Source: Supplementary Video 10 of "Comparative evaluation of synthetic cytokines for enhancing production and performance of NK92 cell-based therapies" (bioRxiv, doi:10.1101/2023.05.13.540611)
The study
The authors engineer the human natural killer-like line NK92 to express different synthetic cytokines, and compare how each affects NK92 growth and activity against K562 tumour cells in culture.

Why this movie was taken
It is one of a set of co-culture assays, one per NK92 line. Here the NK92 cells carry 3xFLAG-tagged Neo2/15 (a soluble IL2/IL15-like synthetic cytokine) with an added IgE signal peptide. They were kept without IL2 for 1 day, then mixed with K562 at about 3 NK92 per K562. K562 express mScarlet-I (dsRed filter), NK92 express mNeonGreen (EYFP filter), and DAPI in the medium marks cells that are no longer viable. The colours are not stated in a caption; from the filters, red should be K562, green NK92 and blue DAPI. Single field, 10x objective, 4 h in total; imaged every 5 min according to the methods, but the file has 25 frames, so probably about 10 min per frame. The clock is printed top right. The white boxes are drawn on and not explained. No scale bar.

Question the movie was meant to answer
Over 4 h together, how do the K562 and NK92 cells behave, do they make contact, and does the DAPI signal change in either, when and where?

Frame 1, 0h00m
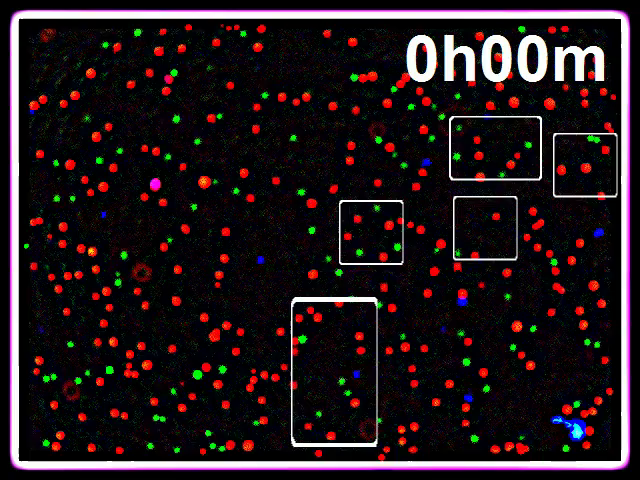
This is a killing assay between two suspension cell lines. NK92 cells normally need IL2. Here they make their own substitute, Neo2/15, which is known to signal through the IL2 receptor beta and common gamma chains, and the IgE signal peptide should send it out of the cell to act on the producer and its neighbours. K562 leukaemia cells carry almost no MHC class I, so they barely inhibit NK cells. In other work, an NK cell that meets such a target forms a synapse and releases perforin and granzymes. DAPI reports the outcome late, entering once the membrane is breached. The test is whether NK92 cells starved of IL2 for a day can still find and kill targets.

At the start, killing has barely begun, if at all. Both populations are round and scattered, and most NK92 touch no K562, although a few already lie beside one. Nearly all K562 exclude DAPI; one bright mScarlet-I cell is strongly DAPI-positive, so it was probably dying before or during mixing. Most other DAPI objects show no clear reporter, probably older dead cells, and one irregular clump may be debris. Visible K562 outnumber visible NK92 despite the intended 3:1 excess of NK92, so some effectors may be too dim to see or unevenly settled.

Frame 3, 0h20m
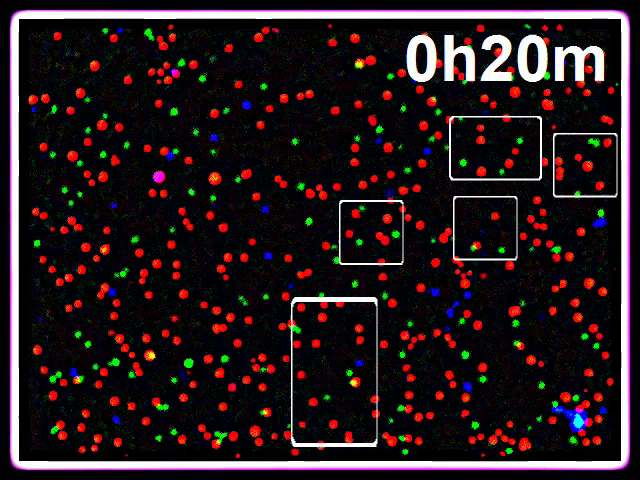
Effectors are starting to touch targets, but there is no wave of killing yet. About 37% of NK92 lie next to a K562, roughly what chance scattering would give, so most contacts may be accidental so far. In the tall boxed area, one of two neighbouring NK92 closes on a nearby K562 and overlaps it by 0h20m, a similar pair forms in the box below the wide one, and at the tall box's upper left an NK92 has lain against a K562 since at least 0h10m. These are probably early conjugates, in which adhesion and activating receptors would build a synapse; at 10x, one cell lying over another could look the same.

Both populations are also still settling. The blurred K562 rings seen at the start are gone and more cells of both types are in focus, which supports uneven settling as part of the earlier count mismatch. Most new DAPI-positive objects appear without a visible mScarlet-I precursor, so they are probably dead cells sinking into view. One K562 in the lower left seems to gain faint DAPI, but no NK92 visibly touches it, so its cause of death, if it is dying, remains open.

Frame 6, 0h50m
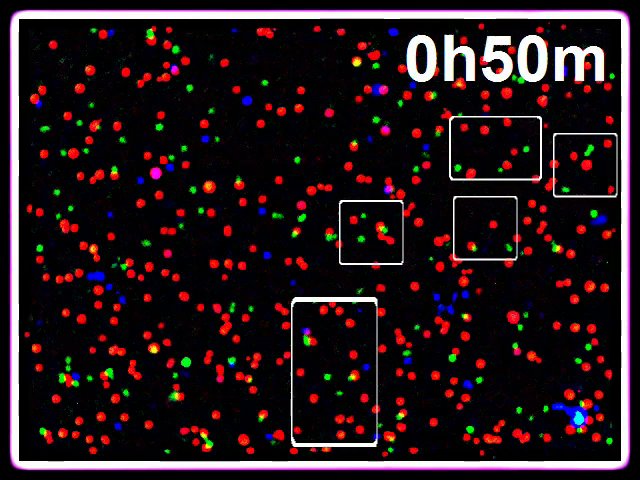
Killing has now started. The clearest case is at the upper left corner of the tall box, where an NK92 had been against a K562 since at least 0h10m. That K562 is DAPI-positive by 0h30m, so at least about 20 minutes of contact came first, and by 0h50m its DAPI dominates over a mean mScarlet-I signal that has fallen by nearly half, probably because the protein leaks out through the breached membrane. This timing fits perforin and granzyme delivery, though neither is labelled. The same NK92 now also overlaps a second K562, possibly a next target.

Several other K562, mostly in the upper middle of the field, have also become DAPI-positive. Some had NK92 nearby, but the killer cannot be assigned for each.

Contact does not guarantee rapid lysis: the conjugates at mid-height in the tall box and in the box below the wide one persist for 30 minutes with no clear DAPI, and a new one has held in the central box since 0h40m. These may be slow or incomplete synapses. The faintly DAPI-positive K562 in the lower left has barely progressed. I see no clear NK92 death; one NK92 touching DAPI has moved onto an already dead cell.

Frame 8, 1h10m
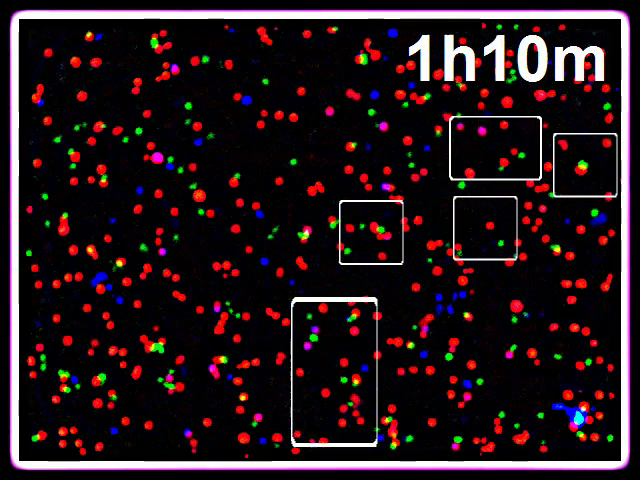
Killing is now spreading, and at least one NK92 appears to have killed twice. The effector at the upper left of the tall box was overlapping a second K562 at 0h50m. That K562 is DAPI-positive by 1h00m, and by 1h10m the NK92 sits between two dead targets. A second lysis so soon suggests it still had lytic granules to deliver; in other work NK cells release only about 5-10% of their granules to kill a target [PMC9088006].

DAPI-positive K562 now appear across the field, reaching about 7% of visible K562 at 1h00m from 1-2% at 0h40m. In the central box, one touching the persistent NK92 gains DAPI from 1h00m. Two in the wide box become positive with no NK92 attached, perhaps after an earlier contact or from another cause.

Outcomes still vary: the older conjugate at mid-height in the tall box remains without clear DAPI after about 50 minutes, while below it a separate small NK92 reaches a group of K562 by 1h10m. In the far-right box, a close pair of NK92 has moved onto a K562 that still excludes DAPI. One NK92 near the top of the tall box overlaps faint DAPI, but a dead object lay nearby, so its death is not established.

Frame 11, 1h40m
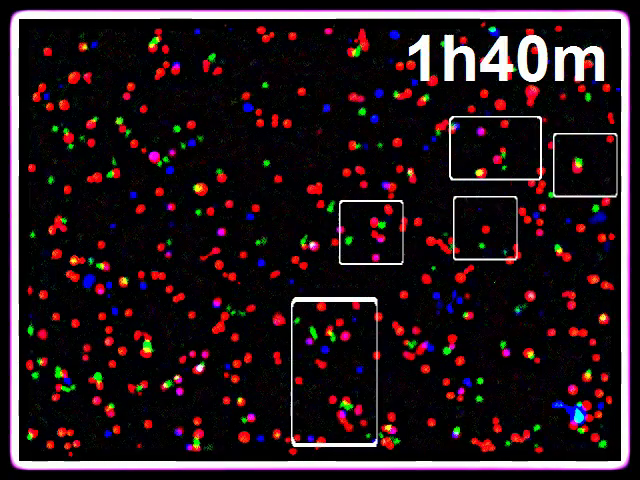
Killing is now concentrated where NK92 and K562 cluster: about 27% of K562 touching an NK92 are DAPI-positive, against 12% of those well away from any. In two clusters left of the tall box, dead K562 already had NK92 around them, and more K562 there turn DAPI-positive by 1h40m. Either one effector kills repeatedly or several share the work; at this spacing I cannot tell which.

In the lower tall box, a K562 becomes DAPI-positive at 1h20m beside the small NK92 that had reached its group by 1h10m. The mid-height conjugate is joined by a second NK92 at 1h20m and only comes down next to this group at 1h30m, still holding its own DAPI-negative K562. The small NK92 is therefore the likelier killer, and the slow conjugate remains unlysed. The K562 held by the NK92 pair in the far-right box shows a first DAPI tinge at about 1h30m to 1h40m, again suggesting a slow kill. Another conjugate in the left of the field keeps its K562 DAPI-negative throughout.

New contacts still form, including one in the wide box at 1h30m. A few NK92 now overlap DAPI, for example near the top edge, so effector death is possible, but an underlying dead cell could look the same.

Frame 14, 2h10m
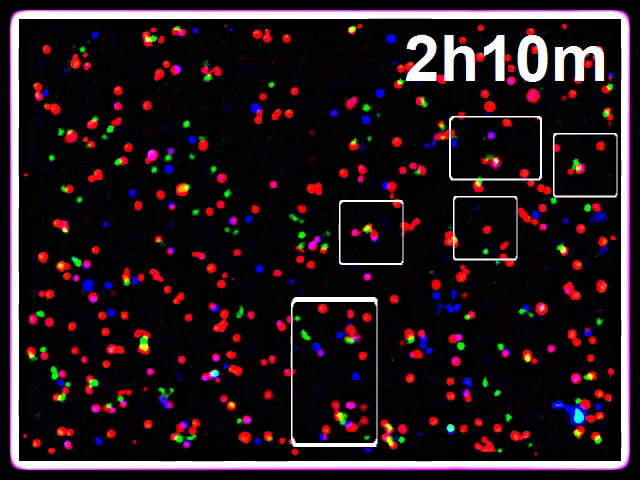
Killing continues, more often in contact than out of it. The slow kill suspected in the far-right box holds up: its K562 is strongly DAPI-positive by 2h10m with the NK92 pair still attached, so at least one effector has not detached promptly from a dying target. In the wide box, an NK92 beside a faintly positive K562 since 1h40m now overlaps it, and its DAPI signal strengthens. At the bottom of the tall box, several K562 around the NK92 now carry DAPI, as expected for serial or shared killing.

Contact still does not ensure lysis. The other wide-box conjugate drifts down out of the box, and the long-lived one in the left of the field persists, both without clear DAPI. In the central box, the NK92 has moved onto a K562 between two dead ones. An isolated K562 in the box below the wide one stays DAPI-negative with an NK92 nearby but not touching, consistent with contact-dependent killing.

Effector death is still uncertain. An NK92 near the bottom edge overlaps DAPI, but at 2h00m it was touching a dying K562, so stacking is likelier. A better candidate is a small, dim mNeonGreen body near the lower right of the box below the wide one, which carries DAPI without mScarlet-I.

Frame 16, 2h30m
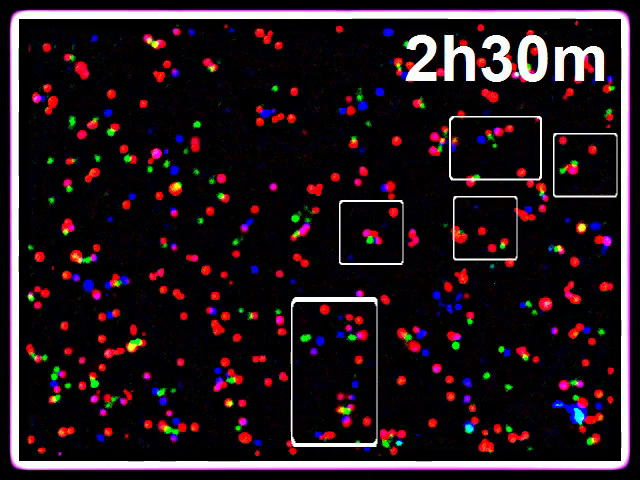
Slow contacts may now be resolving into deaths. The conjugate that drifted out of the bottom of the wide box shows a first, weak DAPI tinge in its K562 by 2h30m, with the NK92 still alongside, about an hour after it formed. This would fit a delayed lytic hit or a slower apoptosis ending in membrane breach, but the signal is too faint to call a death. In the cluster just left of that box, K562 touching NK92 turn clearly DAPI-positive.

NK92 keep searching. In the box below the wide one, the nearby NK92 moves to a different K562 and touches it by 2h30m, with no DAPI yet, while the isolated K562 remains negative. In the central box, the NK92 shifts beside the K562 lying between two dead ones, but that cell still excludes DAPI.

Just right of the central box, two adjacent K562 become positive with no NK92 visibly attached, so contact at that moment is not required; delayed death after earlier contact or an unseen effector is possible. The conjugate in the left of the field remains unlysed.

In the lower left, an NK92 that overlapped DAPI at 2h20m now lies clear of it, so that effector was probably sitting over a dead K562.

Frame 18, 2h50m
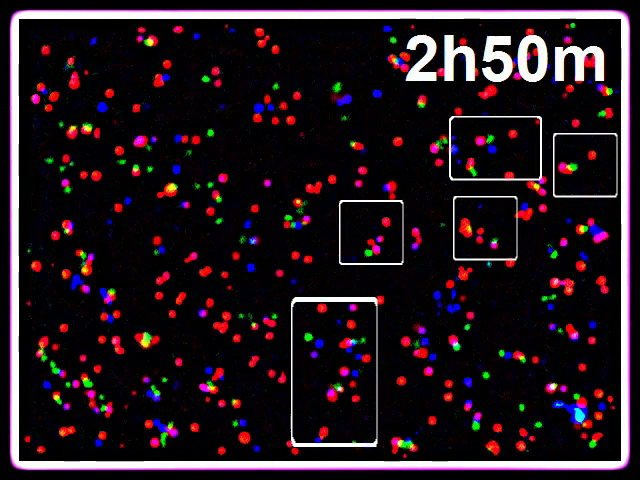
NK92 are still converting contacts into deaths, with wide variation in delay. In the box below the wide one, the K562 newly touched at 2h30m is already DAPI-positive at 2h40m, and strongly so at 2h50m with the NK92 overlying it. The isolated K562 nearby stays DAPI-negative, which fits lysis aimed at contacted cells rather than a diffusing toxic factor. A second neighbour that the NK92 passed close to at 2h30m is starting to gain faint DAPI without attached NK92, so a brief touch may be enough, or it may be dying from another cause.

The conjugate that had left the wide box drifts back in with its NK92 attached, and DAPI in its K562 is still weak. In the far-right box NK92 remain on the dead target, and in the central box one K562 next to the effector still excludes DAPI. The conjugate in the left of the field also remains unlysed, suggesting a weak synapse or a depleted effector.

In the tall box, DAPI now overlaps mNeonGreen in both NK92-containing groups, and the mNeonGreen looks dimmer and more ragged. Those NK92 may be dying, or simply overlying dead K562; near the bottom edge, an NK92 that overlapped DAPI up to 2h30m has now separated from it. The small mNeonGreen body below the box under the wide one now carries DAPI as strong as its mNeonGreen, with no K562 touching it, making it the best candidate for a dead effector.

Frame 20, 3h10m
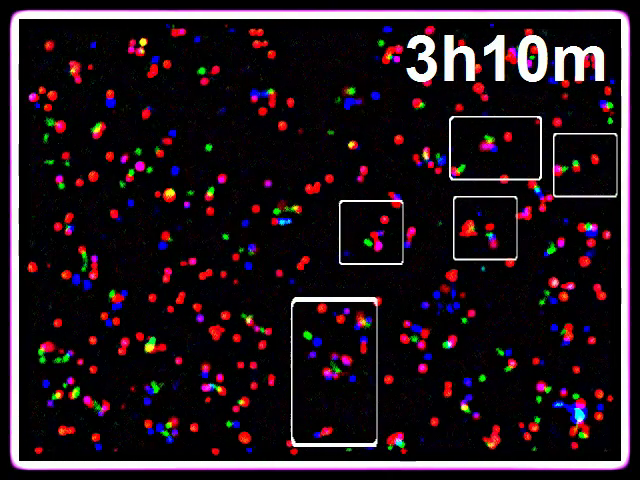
NK92 are still changing targets, and some that looked spent are still active. In the tall box, the upper NK92 that overlapped DAPI at 2h50m shifts onto another K562, and the lower one stays spread among several dead K562 with less DAPI over it. My suspicion that these two were dying therefore weakens.

In the far-right box, the NK92 pair splits up: one stays by the dead K562, while the other sits on a small K562 without clear DAPI.

In the box below the wide one, the first K562 hit loses mScarlet-I while DAPI remains, consistent with protein leaking out after membrane breach, and the neighbour that was faint at 2h50m is now clearly DAPI-positive, though no NK92 was seen holding it. The untouched isolated K562 stays DAPI-negative, as does the long-lived conjugate in the left of the field. Across the field, roughly 40% of visible K562 are now DAPI-positive.

NK92 signal now overlaps DAPI above the central box and just below the wide box's right corner. These are candidate effector deaths, but an underlying dead K562 remains possible.

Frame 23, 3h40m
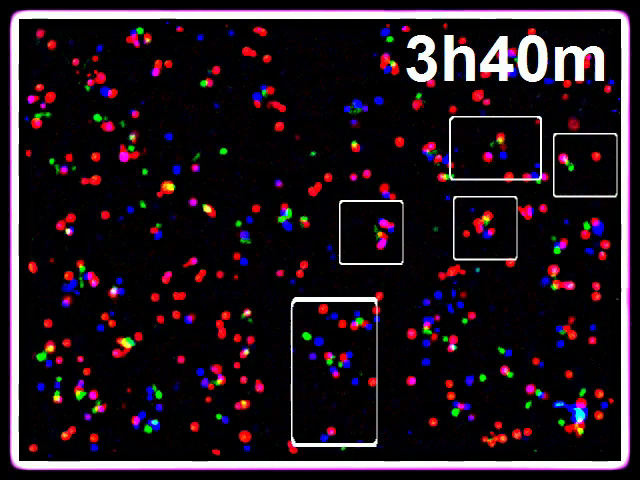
NK92 are leaving dead targets and engaging live ones, so late in the assay some can still detach and search. In the wide box, an NK92 on a DAPI-positive K562 at 3h10m reaches a live neighbour by 3h20m and still overlaps it at 3h40m, with no clear DAPI. In the box below, the effector moves off its dead targets toward the nearby K562 group, which already holds another NK92 and still mostly excludes DAPI. Further lysis of these cells is therefore not established.

Just below the wide box's right corner, mNeonGreen separates from DAPI by 3h30m, so my candidate NK92 death there was probably a live effector over a dead cell.

The K562 group in the box below the wide one opens out into cell-sized lobes at 3h30m, so it is more likely several clumped K562 than one blebbing cell. Near the upper left of the field, mScarlet-I breaks into small pieces beside an NK92; this may be apoptotic blebbing before DAPI entry, as granzymes can cause. The left-field conjugate remains unlysed.

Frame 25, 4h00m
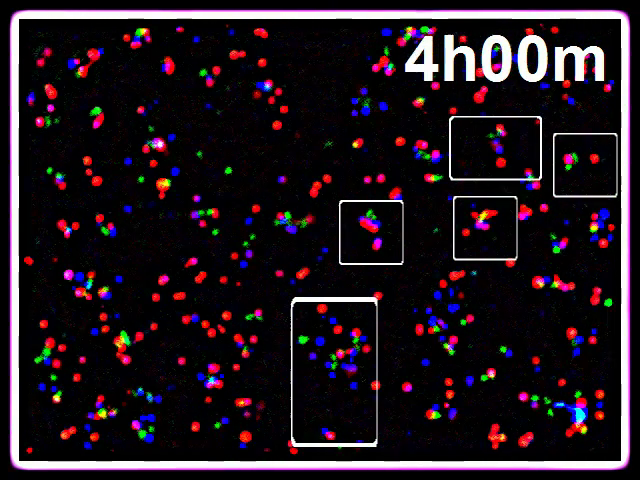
Killing is still local and incomplete when the assay ends: about 45% of visible K562 are DAPI-positive, and roughly two thirds of NK92 now lie against a K562, where chance would give about a quarter. In the far-right box, both NK92 cluster on the dead K562, while the untouched neighbour excludes DAPI to the last frame. In the tall box, effectors gather around one mixed group of live and dead K562, as serial or shared killing would produce, while the NK92 at the upper left that killed twice by 1h00m still lies near dead cells with no new target. The central-box NK92 and its K562 shift together, so adhesion probably holds despite motility.

Slow contacts remain: the left-field conjugate shows no clear DAPI, and nor does the main wide-box target, although a small mScarlet-I body beside it has turned DAPI-positive under the NK92. In the box below, DAPI lies within the contacted group but could belong to the earlier dead targets. Near the upper left, the small mScarlet-I pieces are no longer distinct, weakening my blebbing suggestion. A few NK92 overlap DAPI there, so effector death stays unproven.

Many K562 survive, often without visible contact. IL2-starved Neo2/15 NK92 can evidently find and probably kill targets repeatedly, but this movie alone cannot show that Neo2/15 causes that ability.

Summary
NK92 cells kill by touching a target, forming a synapse and, as known from other work, releasing perforin and granzymes. DAPI enters only after the membrane fails, so it reports death late. Here the NK92 made their own IL2/IL15-like signal, Neo2/15, after a day without IL2.

At 0h00m both populations were mostly scattered and nearly all K562 excluded DAPI. Contacts at 0h20m were no more common than chance, while cells were still settling. At the upper left of the tall box, a K562 contacted by 0h10m became DAPI-positive by 0h30m and a second by 1h00m, probably serial killing by one NK92. DAPI-positive K562 then rose from about 1-2% (0h40m) to 20% (1h40m), 36% (2h40m) and 45% (4h00m), increasingly within mixed clusters. Some contacts led to DAPI only slowly, as under the NK92 pair in the far-right box (contact 1h00m, DAPI 1h30m to 2h10m), and the left-field conjugate never clearly did. From 3h10m, some NK92 left dead targets for live ones. At 4h00m, just over half of visible K562 still excluded DAPI.

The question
The movie answers this partly. Contact is clear: NK92 lying against a K562 rise from 37% (0h20m, chance level) to about two thirds by 2h00m, roughly double chance. DAPI clearly rises in K562, from about 0h30m, and more in those touching an NK92 (51% at 4h00m) than in those well away (31%). The best cases are the tall box (0h10m to 1h00m), the far-right box and the box below the wide one (2h30m to 2h40m). Some K562 became positive with no visible NK92 attached, and some dead cells simply settled into view. NK92 death is not proven: most mNeonGreen–DAPI overlaps could be stacked cells, and several came apart (2h30m, 2h50m, 3h30m), but one small, dim mNeonGreen body below the box under the wide one gained DAPI away from any K562 and may be a dead effector.

The study's companion movies help only in part. K562 alone stay about 99% DAPI-negative for 4 h, so background death is low. Neo2/15 without the IgE signal peptide reaches about 15%. But the soluble-backbone control reaches about 82%, including K562 far from any NK92, so DAPI brightness in these rendered movies cannot rank the lines or show what Neo2/15 contributes.

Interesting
1. The delay from contact to DAPI varies, from about 10 minutes (box below the wide one) to never within the movie. This could reflect differences in effector lytic stores or in target resistance. I am fairly sure of the variation, not its cause. Test: faster, higher-magnification imaging with a granule dye and a granzyme or caspase reporter.

2. Dying K562 lose mScarlet-I while keeping DAPI (tall box, 0h50m; box below the wide one, 3h10m). Protein leakage is likely, so counting only double-positive cells could underestimate killing. I am moderately sure. Test: track single K562 carrying a nuclear-retained reporter.

3. NK92 gather on K562 well beyond chance, while K562 lie next to each other little more than when cultured alone, so the clusters are mostly built around effectors. Some NK92 then stay by dead targets; the one that killed twice by 1h00m found no third by 4h00m. Clusters could aid serial killing or trap effectors; stickiness or chemokines could cause them. I am sure of the association, unsure of its effect. Test: adhesion (LFA-1) blockade, DNase and perforin-deficient NK92, tracking kills per NK92.

